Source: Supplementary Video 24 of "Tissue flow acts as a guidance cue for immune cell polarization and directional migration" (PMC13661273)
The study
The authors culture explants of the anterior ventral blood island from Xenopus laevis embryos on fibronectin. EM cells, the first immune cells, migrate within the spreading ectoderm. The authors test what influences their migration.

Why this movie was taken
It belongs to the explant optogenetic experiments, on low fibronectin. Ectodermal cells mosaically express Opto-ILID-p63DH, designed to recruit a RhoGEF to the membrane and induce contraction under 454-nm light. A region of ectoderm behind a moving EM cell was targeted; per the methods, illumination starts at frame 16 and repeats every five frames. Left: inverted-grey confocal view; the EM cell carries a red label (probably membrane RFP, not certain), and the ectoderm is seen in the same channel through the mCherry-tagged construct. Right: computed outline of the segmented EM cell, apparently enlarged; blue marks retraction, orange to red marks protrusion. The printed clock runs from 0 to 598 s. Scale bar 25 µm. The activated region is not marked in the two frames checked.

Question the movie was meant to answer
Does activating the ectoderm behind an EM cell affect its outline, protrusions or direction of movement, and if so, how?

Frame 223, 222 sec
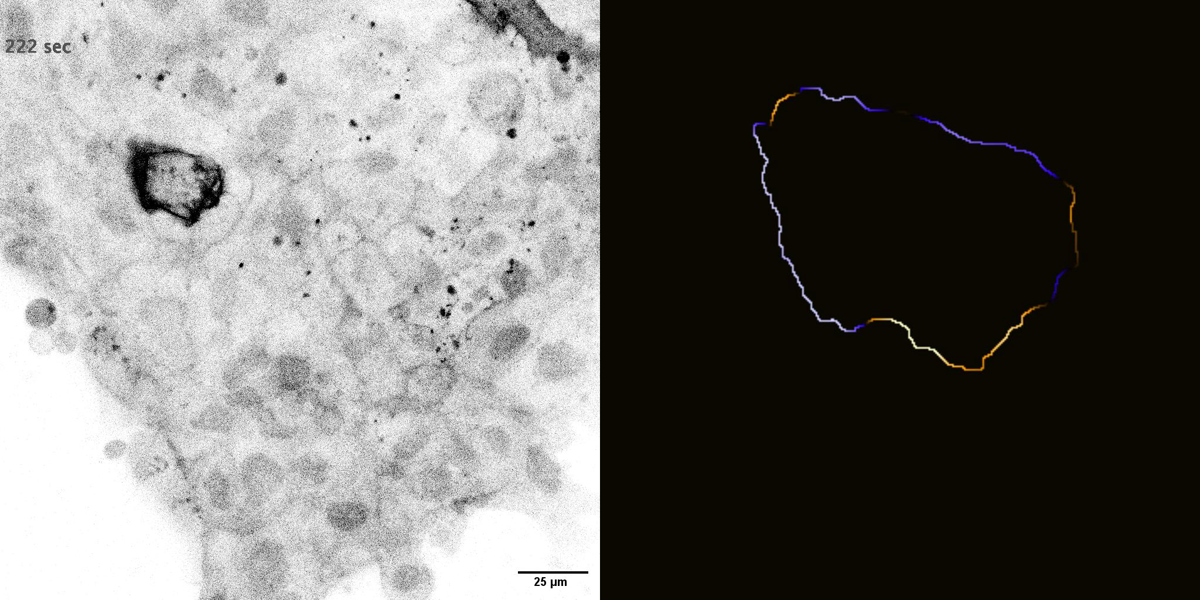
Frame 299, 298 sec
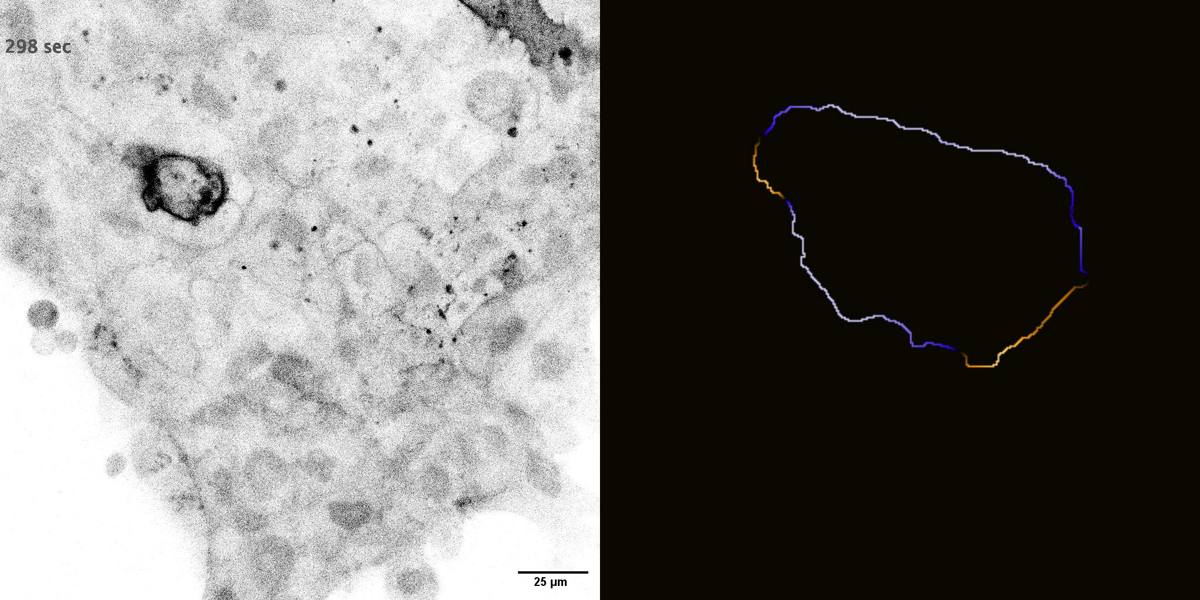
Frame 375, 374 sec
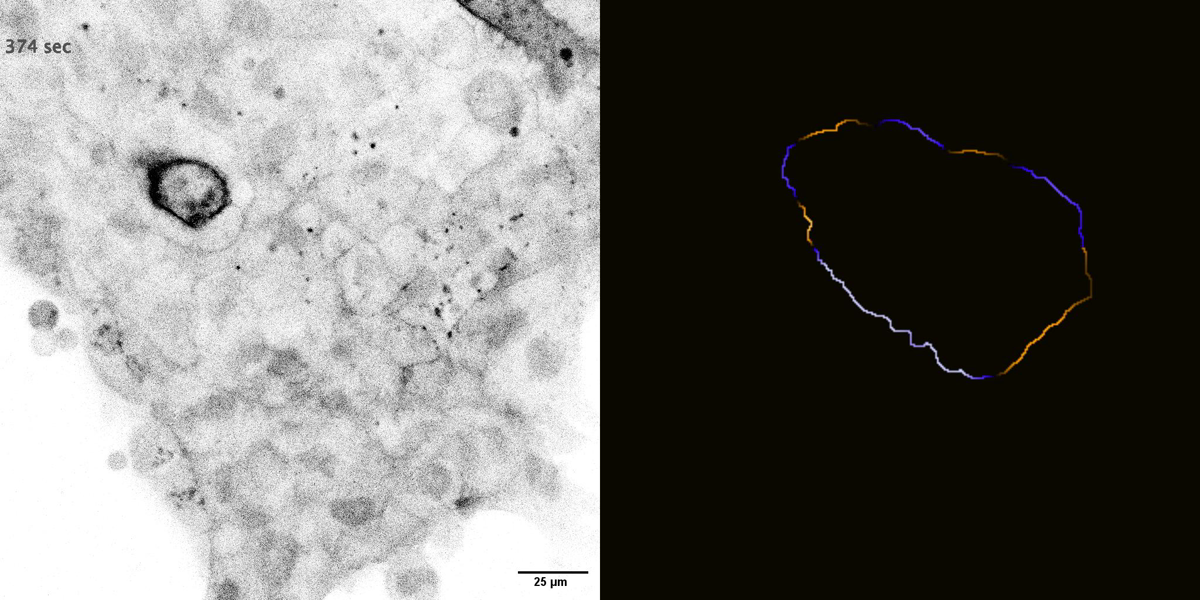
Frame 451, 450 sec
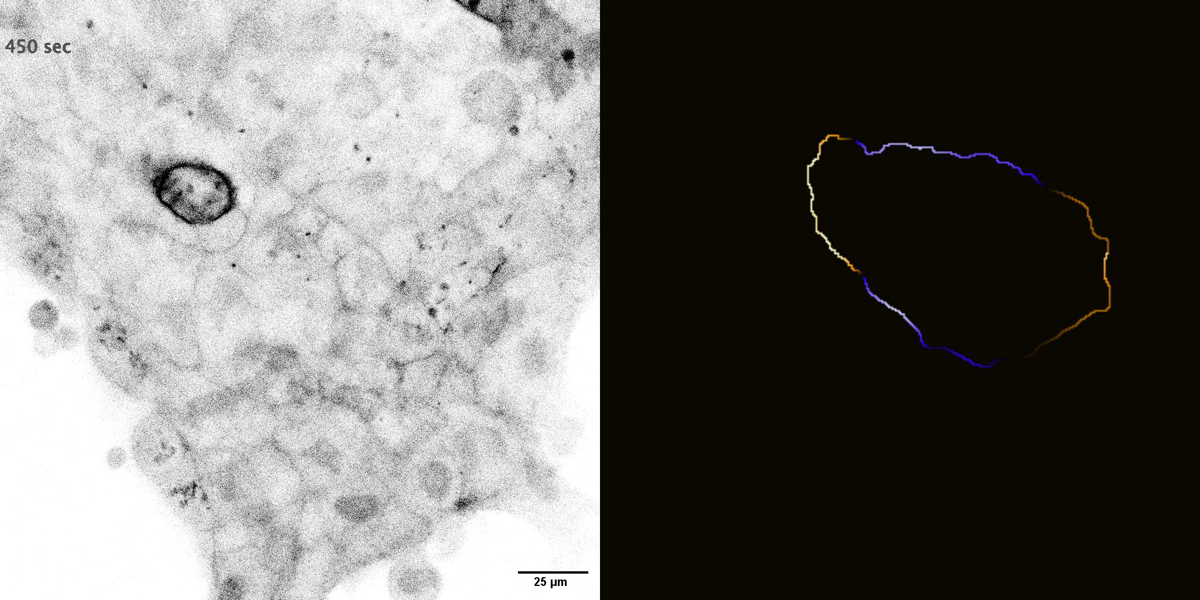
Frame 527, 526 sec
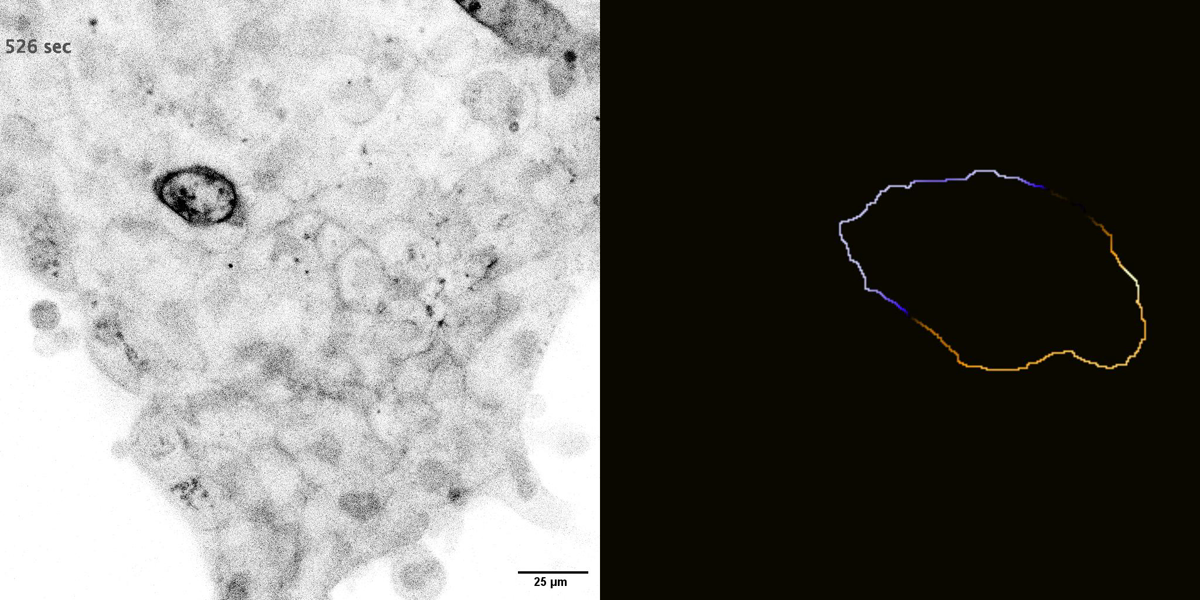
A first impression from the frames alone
The new front forms where a pale pocket closes, inside a thin ring around the smooth end. Seen: a fine arc partly encircles the smooth end from early after light, and the gap between arc and EM cell narrows over the movie. A small, very pale round pocket touches the smooth end from about frame 274 to 445, becomes hard to see around 462-479, and the persistent lobe appears in about that place and time. The lobe then lies along the remaining rounded outline. Inference: the EM cell may push into an existing fluid space or along the seam between two ectodermal compartments, so local geometry or opening of a gap could set the place and time of the front. The notes treat the arc only as a probable boundary that moves with the tissue and do not link pocket loss to lobe birth.

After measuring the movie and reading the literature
New immune-cell lobe starts at a neighbour-cell seam
In one frog immune cell (one lobe, one movie), a new lobe began at the seam between a long-standing pale pocket and a rounded neighbouring compartment while the pocket was closing, but whether the pocket or seam chose the place or time was not tested.

What is missing comes first. There is one cell and one lobe; no z-stack, no fluid dye, no unlit cell with a pocket, and the published figures could not be seen. No causal claim about pocket or seam can be tested here.

The embryonic myeloid (EM) cell starts with its broad lamella on the left and a smooth end on the right. A circle of ectoderm below it is lit, and is briefly drawn on the frames. The first reader saw a ring and a pale pocket at the smooth end, and proposed that the new front arises where the pocket closes.

Much of this is there, with corrections. The ring is the wall of two rounded compartments plus the outer wall of the pocket. The compartment walls become visible from the first lit frame, and membrane signal also rises elsewhere, which suggests labelling by the recruited mCherry construct rather than new anatomy. The pocket is present from the first frame. A similar pocket and compartment sit beside the cell in Video 23, which the legend describes as the same cell; that it was filmed just before is inferred.

The gap holds at about 9-10 um until about index 360, then shrinks to about 6 um as the cell edge advances against a nearly fixed wall. The lobe rises at about 465-474, when the pocket still has about a quarter of its area, and the pocket is gone by 528. The lobe starts at 22 degrees, beside the pocket/compartment seam (22-24 degrees), not at the pocket centre (2-5 degrees), and then runs along the wall.

Several measurements count against a seam or pocket cause. The seam had only a small bump until about 465. The other seam lost its protrusion while persisting. The early cusp was offset from its seam by 2-8 degrees, and the seam reading may include blur from the cell. In Video 23 the pocket did not become a front. Two seams cover about a quarter of the arc, so one hit can be chance. Against a simple pull toward the light, the lobe points 48-60 degrees away from the lit centre, although at index 144 the tip was within 15 degrees. The cell's imaged area halves, so depth changes may contribute.

I favour flow-driven reversal with the front filling a space left at the former rear. Following pre-existing spaces is known in leukocytes, and a border-cell model builds on gaps between cells. What remains new is a seam coincidence in one cell, unreported in the passages I read.

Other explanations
1. Seam or pocket geometry biases where the lobe emerges, within a flow-driven reversal (about 20%). For: lobe within about 2-4 degrees of the pocket/R seam (1 of 1 lobe); the lobe's poor alignment with the ROI; the early cusp (48-66 degrees, 30-246) drifting with the R/L seam (56-72). Against: the cusp is consistently offset from that seam by 2-8 degrees; seam sampling just outside the cell may include EM blur; the R/L seam persisted after about 280 with little protrusion; the pocket/R seam had only a small bump until about 465; the Video 23 pocket did not become a front; about 25% of a -30 to 100 degree arc lies within 8 degrees of one of two seams (hand estimate, no permutation run), so chance is plausible.

2. The pocket's closing sets the time (about 5%). Against: the lobe begins before the pocket is gone, and the cell's advance itself closes it.

3. Passive moulding by rounded compartments (about 10%): suits the early cusp; less so a lobe that squeezes R.

4. Focus or z effect (about 20%): imaged EM area falls from about 8700 to 4200 px, and one plane cannot exclude pocket and lobe at different depths.

Pocket content is open: fluid, vacuole, or unlabelled mosaic cell. It is darker than clipped medium (235 v 255), which does not fit a full-depth opening; one pale cell read 220-223, below the pocket. An optical halo is unlikely: the pocket has a wall and is one-sided.

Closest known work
Nearest opened: PMC13661273 (source; passages): same cell and movie, reversal ascribed to tissue flow; left as new is only the lobe's start at a pocket/compartment seam in 1 cell.
PMC12307229 (opened, passages): leukocytes follow the path of least resistance among pre-existing pores. Same principle; differs in setting.
PMC13128136 (opened, passages): border-cell model citing guidance by tissue topography and gaps between nurse cells; fly cell cluster, no optogenetics.
PMC8735623 (opened, passages): fly macrophages invade between ectoderm and mesoderm; tissue-scale interface.
PMC10110502 (opened, passages): germ cells change protrusion type in ectoderm; neighbours' cortical tension matters; no seam site.
Not opened: PMC8103818 (Dai 2020, border-cell topography; not in the open collection, known by citation). Abstract only: PMC8651297 (microglial entry routes), PMC10499897 (inward membrane curvature inhibits actin in immune-like cells; possible mechanism).

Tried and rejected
First pocket segmentation found nothing, threshold too strict; replaced by a seeded tracker that follows the visible pocket. Grey-level lobe area was unstable because core and lobe swapped; replaced by polar excess radius. Fixed-point chamber intensities overlapped the moving EM cell and are not used for content. Frame repeats: none, minimum frame difference 13.7. Rejected: optical halo; ring as new anatomy made by light (its labelling is light-linked; pocket already present); pocket as sufficient trigger (beside the cell about 465 s with only a small bump, and not the front in Video 23). Not done: permutation test of seam-lobe coincidence, z test, seam scoring in other cells.

